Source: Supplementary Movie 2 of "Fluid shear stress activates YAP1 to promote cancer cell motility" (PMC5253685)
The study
The authors grow human cancer cells on soft, collagen-coated PDMS (silicone) channels, pass medium over them to apply wall shear stress (the frictional force of flowing fluid), and test how this force affects cell behaviour and signalling.

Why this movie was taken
It is the flow half of a basic pair; Supplementary Movie 1 shows the same cell line without flow. The cells are PC3, a highly metastatic human prostate cancer line, with no drug or gene knockdown mentioned. A syringe pump drives fresh medium one way through the channel in laminar flow, giving 0.05 dyne/cm2. The image is phase contrast on an inverted microscope, single panel, with no fluorescent marker, at 37 °C and 5% CO2. The methods give one image every 3 min for 6 h, and the caption says 6 h of culture; this file has only about 50 frames, so the real interval between its frames is unsure. Playback is stated as 7 frames per second. No clock, scale bar or flow direction is given.

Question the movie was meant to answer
How do the cells behave on the channel surface during flow: do they move, how far and in which directions, and does their shape change?

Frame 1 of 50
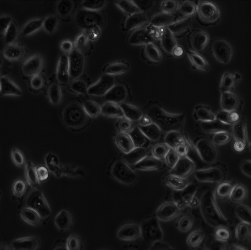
PC3 prostate cancer cells sit here on collagen-coated silicone, which they grip through integrin adhesions linked to actin. In such cells, actin polymerisation normally pushes a thin lamellipodium forward while myosin contraction pulls in the rear, so a cell that breaks symmetry crawls. PC3 cells generally hold only loose contacts and can migrate singly. The experiment adds a very weak frictional force, 0.05 dyne/cm2, far below typical arterial shear, and asks whether the cells sense it and change their motility or shape. A force this small would more plausibly act through signalling at the membrane and adhesions than by dragging attached cells along.

At the start the cells are subconfluent: small clusters and chains with abutting borders, isolated cells, and open collagen to move into. Their shapes are mixed. Many are oval or polygonal, some are elongated or wedge-shaped, and a few are broad and flat with a faint thin margin, which suggests wide spreading. Their long axes point in many directions, so no common alignment is evident. Several compact, strongly phase-bright cells are rounded and poorly spread; they could be entering mitosis, loosely attached or dying, and one frame cannot separate these. Granular bright clumps among the clusters are probably debris or dying cells. Movement cannot yet be judged.

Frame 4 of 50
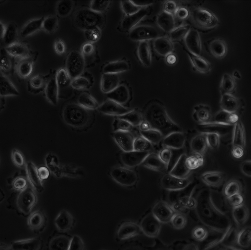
The PC3 cells are crawling and remodelling their contacts, each largely on its own path. Several cells in the clusters shift by up to roughly half a cell body, while the broad spread cells and the debris beside the lower-left group hardly move, so the whole field is not drifting and the flow is not sweeping attached cells along. No shared direction is evident yet.

Shape changes accompany this movement. A wedge-shaped cell in the central chain withdraws its long tail and becomes compact, probably because myosin contraction pulls the rear in as adhesions release. The large flat cell nearby redraws its outline, keeping a taper on one side. A small round cell in the upper left separates from its neighbour, consistent with weak cell-cell adhesion.

In the right-hand cluster, a cell that was already round brightens and shifts while ragged, granular material gathers against its side. Blebbing, death or detachment is at least as likely as mitotic entry, and no division is visible. The granular clump in the upper cluster largely disperses, supporting loose debris, possibly carried off by flow.

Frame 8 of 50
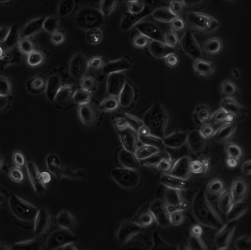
The PC3 cells are cycling between spreading and contraction, and more of them now shorten than extend. In the right-hand cluster, a long stretched cell collapses to an oval within one frame step, while its perpendicular neighbour shortens more gradually toward the bright round cell at its end. Recoil this quick suggests tension released as an adhesion gave way, with myosin probably supplying the pull. In the central chain, another tapered cell becomes compact, opening a gap to the cluster below, and the large flat cell nearby gathers in its skirt as it shifts about half a cell body.

Other cells do the opposite: two in the lower left flatten and widen, and a bright rounded cell in the lower right dims and respreads undivided, so rounding need not mean mitosis or death.

Paths still diverge, while the debris and several bright rounded cells stay put. That favours self-driven crawling over drag; whether shear promotes the contraction requires the no-flow movie.

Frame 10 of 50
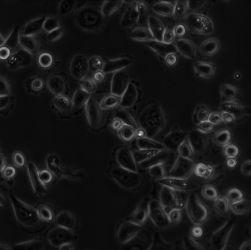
The PC3 cells keep recycling their attachments, and contraction and spreading now run side by side. In the lower right, the broad cell draws its long flank into a teardrop over two steps, while in the right-hand cluster a stretched cell shortens to a bright oval, both fitting adhesion release with myosin pull. Meanwhile a round neighbour there flattens into a spindle, and at the upper left a small round cell elongates against its neighbour.

A nearby bright cell becomes almost perfectly round and leaves its neighbour, through mitotic entry or loosened adhesion; it has not divided. In the central cluster, a small round cell appears between two flat cells and becomes diamond-shaped, probably wedging in by adhering to both; its origin is unclear.

One granular cell vanishes from beneath the broad upper cell, and a similar one appears in the group below. If they are the same, that jump is unusually fast for crawling, so weak attachment and flow may have contributed. Debris and broad cells stay put, and no common direction emerges.

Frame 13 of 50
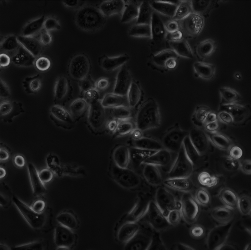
The PC3 cells are still spreading and recoiling, but here cell-cell borders seem to guide where they extend. In the lower-right group, the small diamond-shaped cell stretches stepwise into a spindle along its flat neighbours, supporting the wedging idea, while a nearby oval cell lengthens along its own axis. Both probably extend by actin-driven protrusion over collagen and neighbouring membranes.

The granular cell that had left the broad upper cell hops again in the first step, in nearly the same direction and by more than its own diameter, then lodges among the central-chain cells and slows abruptly. Two hops roughly in line, followed by capture, favour a loosely held cell rolled along by the flow over crawling.

A small bright granular cell on the right dims and flattens over about two steps, so it was probably a loosely attached cell respreading rather than dying. In the upper cluster, a long-tailed cell loses its tail in one step, consistent with sudden adhesion release. The two bright round cells there were already separate, one simply having rounded up, so they are not daughters.

The isolated sphere at the upper left stays round and undivided, leaving mitosis unresolved. Several lower-right cells edge toward the central group while a close neighbour moves away, so attached cells show no clear common direction.

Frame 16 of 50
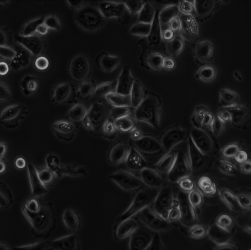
The PC3 cells keep alternating contraction with re-extension, and several now change their axis between one cycle and the next. In the central lower cluster, a spindle lying across its neighbours shortens to an oval in one step, then stretches obliquely along the flat triangular cell. Myosin contraction probably resets its shape before actin protrusion rebuilds it along a new border.

In the right-hand cluster, a long cell holds its shape and then snaps into a bright sphere against the round cell at its end. The pair resembles fresh daughters, but both existed beforehand, and the recoiled cell is already lengthening again. The granular spindle below shortens more gradually, undoing its stretched shape.

Spreading continues elsewhere: a bright round cell in the central chain flattens into a spindle, and the lower-left wedge fans out a wide margin, then loses its long tail. The upper-left sphere remains undivided. Debris holds still, and the cells still share no clear direction or alignment, which argues against passive drag.

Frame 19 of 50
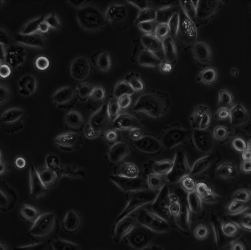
The PC3 cells are breaking and rebuilding their front-rear polarity, most clearly in the central chain. The tall triangular cell there and its neighbours collapse into compact ovals between the second and third of these four frames, while the large flat cell beside them withdraws its long corner and fans a broad margin out on the opposite side, behind which its edge is concave. That is consistent with myosin-driven rear retraction and actin-driven protrusion at a new front.

In the lower-right group, a long wedge snaps to a teardrop in one step, then takes two steps to extend obliquely. Further right, a stretched cell rounds up just as abruptly, then lengthens against its neighbour. Fast recoil followed by slower respreading again fits adhesion release, then rebuilding.

The granular central cell rounds and moves down-left, while a right-hand pair shifts right and slightly up, so attached cells show no shared direction. One bright sphere below the upper cluster turns irregular and granular, possibly blebbing or dying. The upper-left sphere remains undivided.

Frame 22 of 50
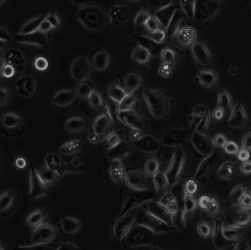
The PC3 cells are releasing neighbours as well as substrate, most clearly in the upper cluster, where tightly packed cells shorten into ovals and open gaps along their former borders. Weak cell-cell adhesion probably lets myosin contraction pull these contacts apart. The granular cell at its edge goes from elongated to nearly spherical, mainly in one step, and the irregular bright cell below becomes a rounder granular body without fragmenting, which leaves its possible death unresolved.

In the lower-right group, the tall triangular cell abruptly loses its broad base and becomes a narrow spindle as the cell beside it rounds, then lengthens again: probably adhesion release followed by new protrusion. At the right, a bright cell leaves one neighbour and joins another; both existed already, so this is no division. The large flat central cell keeps its fanned margin while its concave rear straightens, consistent with retained polarity.

The central granular cell moves left while the lower-left pair moves right, so flow still imposes no common heading.

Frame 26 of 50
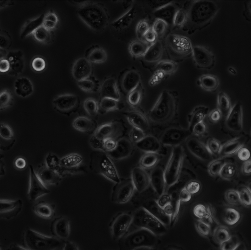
The PC3 cells keep exchanging stretched, anchored states for compact ones, and letting go at one end can carry the cell body onto a neighbour. In the right-hand cluster, a thin spindle holds its length for two steps, then withdraws its far tip over the next two and ends as an oval against the cell with the bright inclusion. This fits adhesion failure followed by myosin-driven recoil, with the remaining attachment probably setting the direction. Beside it, a bright round cell flattens gradually into a spindle, probably by protrusion.

Tapered cells in the upper-left and lower central groups also shorten abruptly, while the central granular cell draws out a long tail. The large flat cell keeps its broad margin but pivots its straight rear edge, so it appears to turn without losing polarity.

The granular body suspected of dying comes apart into two bright lumps over the first two steps, then regathers as a ragged, elongated clump pressed against a round neighbour. It does not respread as an intact cell, so death has become more likely, and the clump is probably cell remains stuck to that neighbour. The upper-left sphere remains undivided, and headings still diverge.

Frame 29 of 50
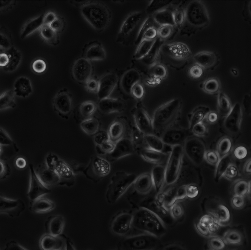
The PC3 cells are again trading compact for stretched shapes. In the upper cluster, round cells that had pulled apart lengthen over two to three steps into spindles lying side by side, so their earlier contraction was reversible and neighbours probably guide the renewed extension.

In the lower-right group, a long-tailed spindle loses its tail in one step, consistent with adhesion release. Further right, a stretched cell shortens to an oval while the cell below draws out a pointed tail. Nearby, a crescent-shaped cell spreads a thin, broad margin over the last two steps, probably an actin-driven lamellipodium; the granular bright cell beside it shifts abruptly onto its lower neighbour in the last step.

A bright round cell also appears beneath an upper-right cell in one step. Its origin is unseen; a loose cell delivered by flow is plausible, and division is not shown. The large flat cell narrows obliquely, losing some of its fanned front. The upper-left sphere remains undivided, and attached cells still share no heading.

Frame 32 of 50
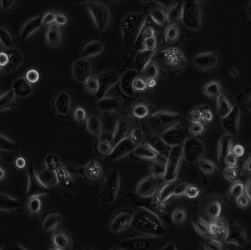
The PC3 cells continue to let go and re-anchor, and a central-chain cell gives the clearest rounding so far. It holds a tapered shape for one step, shortens to an oval, then becomes a bright sphere. Staged rounding fits mitotic entry, but contraction with adhesion loss is equally possible and no division is visible.

In the right-hand cluster, a long-tailed cell collapses in one step to a compact body, then settles between the bright sphere and the cell with the inclusion, while the oval above lengthens into a spindle. In the lower group, a broad cell abruptly frees its long taper from a neighbour and shifts left. The large central cell narrows further and swings its axis. In the lower right, the granular bright cell lying on its neighbour loosens into a lumpy mass, then regathers as a smooth bright sphere with granular lumps still attached: blebbing or a damaged, poorly attached cell is likely.

The sphere that appeared beneath the upper-right cell is gone one step later, supporting a loose cell passing in the flow. The upper-left sphere, still undivided, hops about half its diameter in one step and comes to rest against a flat neighbour, yet another sphere below it stays put, so attachment rather than roundness seems to decide who moves.

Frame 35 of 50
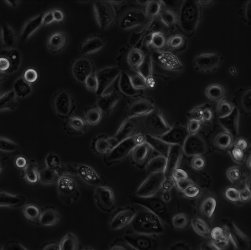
The PC3 cells keep cycling between compact and spread states, and one cycle now answers an open question. The central-chain cell that had become a bright sphere dims to an oval in one step, then flattens into a lens against its neighbours without dividing, so its rounding was probably reversible contraction rather than mitosis. Around it, several flat cells extend and abut along straight borders, probably through protrusion that stops where neighbours meet.

Other cells let go. In the lower-right group, a stretched cell snaps off its tail in one step, leaving granular material behind, then rounds up against the rectangular cell. A tall right-hand cell passes through a wedge before rounding, and the lower-left wedge also shortens over successive steps, so retraction is not always a single recoil. Two bright bodies beside the right-hand cell suggest daughters, but two cells were already there.

The left-hand granular cells behave oppositely, one shortening while its neighbour elongates. The upper-left sphere stays undivided, and no common heading emerges.

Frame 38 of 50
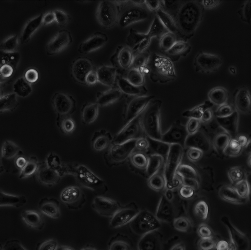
The PC3 cells keep converting between anchored and compact shapes, but the clearest retraction here is gradual. Beside the tall rectangular cell in the lower central group, a broad oblique spindle narrows, becomes a teardrop and ends as a small round cell drawn up toward its neighbours. This staged shortening suggests adhesions yielding in sequence under myosin pull rather than a single failure. Just below, a long, curved flat cell pulls in its extended edge and becomes an upright triangle.

Spreading balances this. On the rectangular cell's other side, a bright cell dims and widens into an arch while its lower neighbour stays compact, and a bright oval at the far right flattens into a spindle, probably through actin-driven protrusion.

In the upper cluster, the bright granular clump shifts up-left as the cells beneath it rearrange, so it is probably stuck to them rather than to the collagen. A pair at the lower left moves in opposite directions, and the upper-left sphere remains undivided, so flow still imposes no clear heading.

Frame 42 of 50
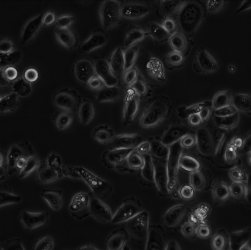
One PC3 cell in the lower right now appears to be dying. It goes from a smooth, bright bean to a knobbly, bleb-covered mass in one step, then stays in place and breaks into lumps over the next three. This fits apoptosis, in which cortical contraction drives blebbing. Necrosis remains possible without a death marker, and one death cannot be blamed on shear.

Its neighbours keep remodelling reversibly. The triangular cell below the tall rectangular one narrows to a teardrop, then loses its upper attachment and widens into an oval. The arched cell beside the rectangle pulls its tapered end in abruptly, becoming a bright oval, while a round cell on the other side lengthens along the rectangle's edge.

The central-chain flat cells separate mid-interval into a spindle and an oval with a broad margin. The upper cluster's granular clump then jumps onto that spindle, so its attachment was weak. The attached cells still share no heading.

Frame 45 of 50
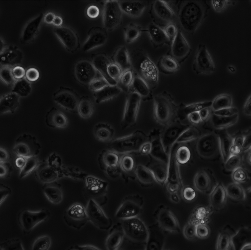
The large flat PC3 cell in the centre resets its polarity. It loses its oblique axis and spreads almost symmetrically for one step, then narrows upright over the next two, with its thin margin now facing right. This probably reflects a lamellipodium rebuilt on a new side.

Neighbours keep switching shape. Beside the tall rectangular cell, a round cell flattens gradually into a thin spindle, while the bright oval below becomes a sphere, then an oval again, without dividing. The granular tailed cell recoils in the last step. At the upper left, a stretched cell snaps into a small sphere against another; both existed beforehand, so they are not daughters.

The lower-right cell suspected of dying sheds fine fragments around a remaining lump, strengthening the case for death. The clump on the central spindle vanishes in one step, and a bright sphere appears just as abruptly at the top; flow may have carried both, whereas attached cells still share no heading.

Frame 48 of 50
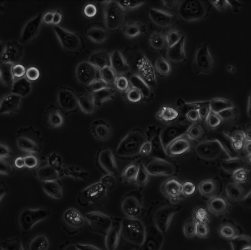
The PC3 cells lose their longest anchorages in two places at once, and they recoil in opposite directions. Below the upper cluster, a tall cell tapers for one step, then snaps upward into a bright sphere. In the same step, the tall rectangular cell in the lower group loses its long edges and gathers at its lower end. Each probably retracts by myosin pull toward its remaining attachment; flow drag alone would not explain opposite recoils.

Neighbours use the freed space: the bright oval beside the rectangle stretches along the flat triangular cell over two steps, while another below widens and fans a margin.

The large flat central cell narrows gradually, then in the last step its place is taken by a bright, knobbly mass. Sudden collapse and blebbing, perhaps death, is likely. However, a lobed clump lay on a lower cell for just one step before, so drifting debris covering it remains possible. Attached cells still share no heading.

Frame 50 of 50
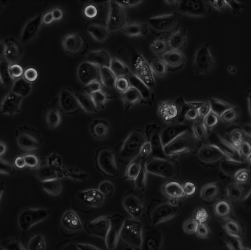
The large central PC3 cell is most likely dying. The bright mass that replaced it stays in place, becomes lobed and then breaks up into a ball of small blebs, much like the lower-right cell earlier. That makes the drifting-debris explanation offered in the last note unlikely. Apoptosis fits, though without a death marker necrosis is still possible, and so is a cause unrelated to shear.

Survivors keep remodelling reversibly. The sphere below the upper cluster dims and respreads with short points over two steps, while the bright oval along the flat triangular cell flattens in one step and then extends further, probably by actin-driven protrusion. Conversely, the upper-left teardrop withdraws its tail over two steps into a round cell, and an upper-right wedge shortens to an oval in one, consistent with adhesion release and myosin pull.

Both pairs of bright spheres on the left stay almost in place and undivided, while a lower-right round cell without obvious protrusions shifts down and to the right by about half its width. Rounding alone therefore does not decide whether a cell moves; firmness of attachment probably does. The movie ends without clear division or alignment, and attached cells share no obvious heading.

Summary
PC3 cells hold collagen through adhesions coupled to actin. They probably extend by actin polymerisation and shorten when myosin contraction outlasts an adhesion. Fifty frames span about 6 h if they cover the captioned culture (about 7 min each), or 2.5 h at 3 min each.

The cells start subconfluent, mixed in shape and without alignment, and crawling is evident by frame 4. From frames 8 to 50 they alternate between stretched and compact states: tails often retract within one frame, whereas respreading often takes two or three. Some retractions are gradual (frame 38). Loose contacts open and re-form, as in the upper cluster (frames 22–29), and a central-chain sphere respreads undivided (frames 32–35). A small cell below the upper cluster turns lobed at frame 19 and splits into lumps at frames 23–24; a lower-right cell blebs abruptly at frame 39, and the large central cell follows at frame 48.

Fixed debris rules out field drift. One-frame recoils are not resolved in time, and some could hide mistaken identity in crowded groups.

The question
Largely answered for this field. Attached PC3 cells move and change shape repeatedly under flow. Most movement is local, but three vesicle-rich cells travel far between frames 13 and 50: the left-hand one about five cell lengths, those from the central and upper clusters about three. One lower-left sphere barely moves (frames 14–50).

Compared with the no-flow movie, which has a similar number of cells, typical cell displacement is about 1.4 to 1.8 times larger, both per frame and over ten frames. This agrees with reports that such shear raises PC3 motility through YAP and ROCK-LIMK-cofilin [PMC9065582], but it rests on one field each and assumes equal frame intervals.

Headings are widely scattered and no alignment develops. A weak average drift toward the lower-left edge is measurable and absent without flow, yet only slightly more than half the tracks follow it. Loosely held bodies differ: several one-step hops (frames 9–11, 29, 31, 42) all run toward the lower edge. Flow probably runs that way, though its direction is not given. Drag thus probably carries loose cells, while attached cells mostly crawl on their own paths.

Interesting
1. Vesicle-rich cells travel persistently. All three followed from frame 13 end nearer the lower edge, the direction in which loose bodies hop. They may be a motile, stressed or lipid-loaded subpopulation, or weakly attached and biased by flow. Confidence in the paths is moderate, in the cause low. Test: track all cells with a nuclear label, stain lipid droplets and lysosomes, and reverse the flow.

2. The upper-left sphere stays round and undivided from about frame 10 to 50, much longer than typical mitosis if the movie spans 6 h. It hops once, at frame 31, then rests against a flat neighbour, which favours poor attachment, although mitotic arrest is not excluded. Test: image histone-labelled chromatin and an adhesion marker.

3. At least three cells probably die, and no division is clear. Ragged, lobed bright bodies also occur in the no-flow movie, so a link to shear is very uncertain. Test: count divisions and caspase-3/7 or propidium iodide signals in matched flow and static channels.

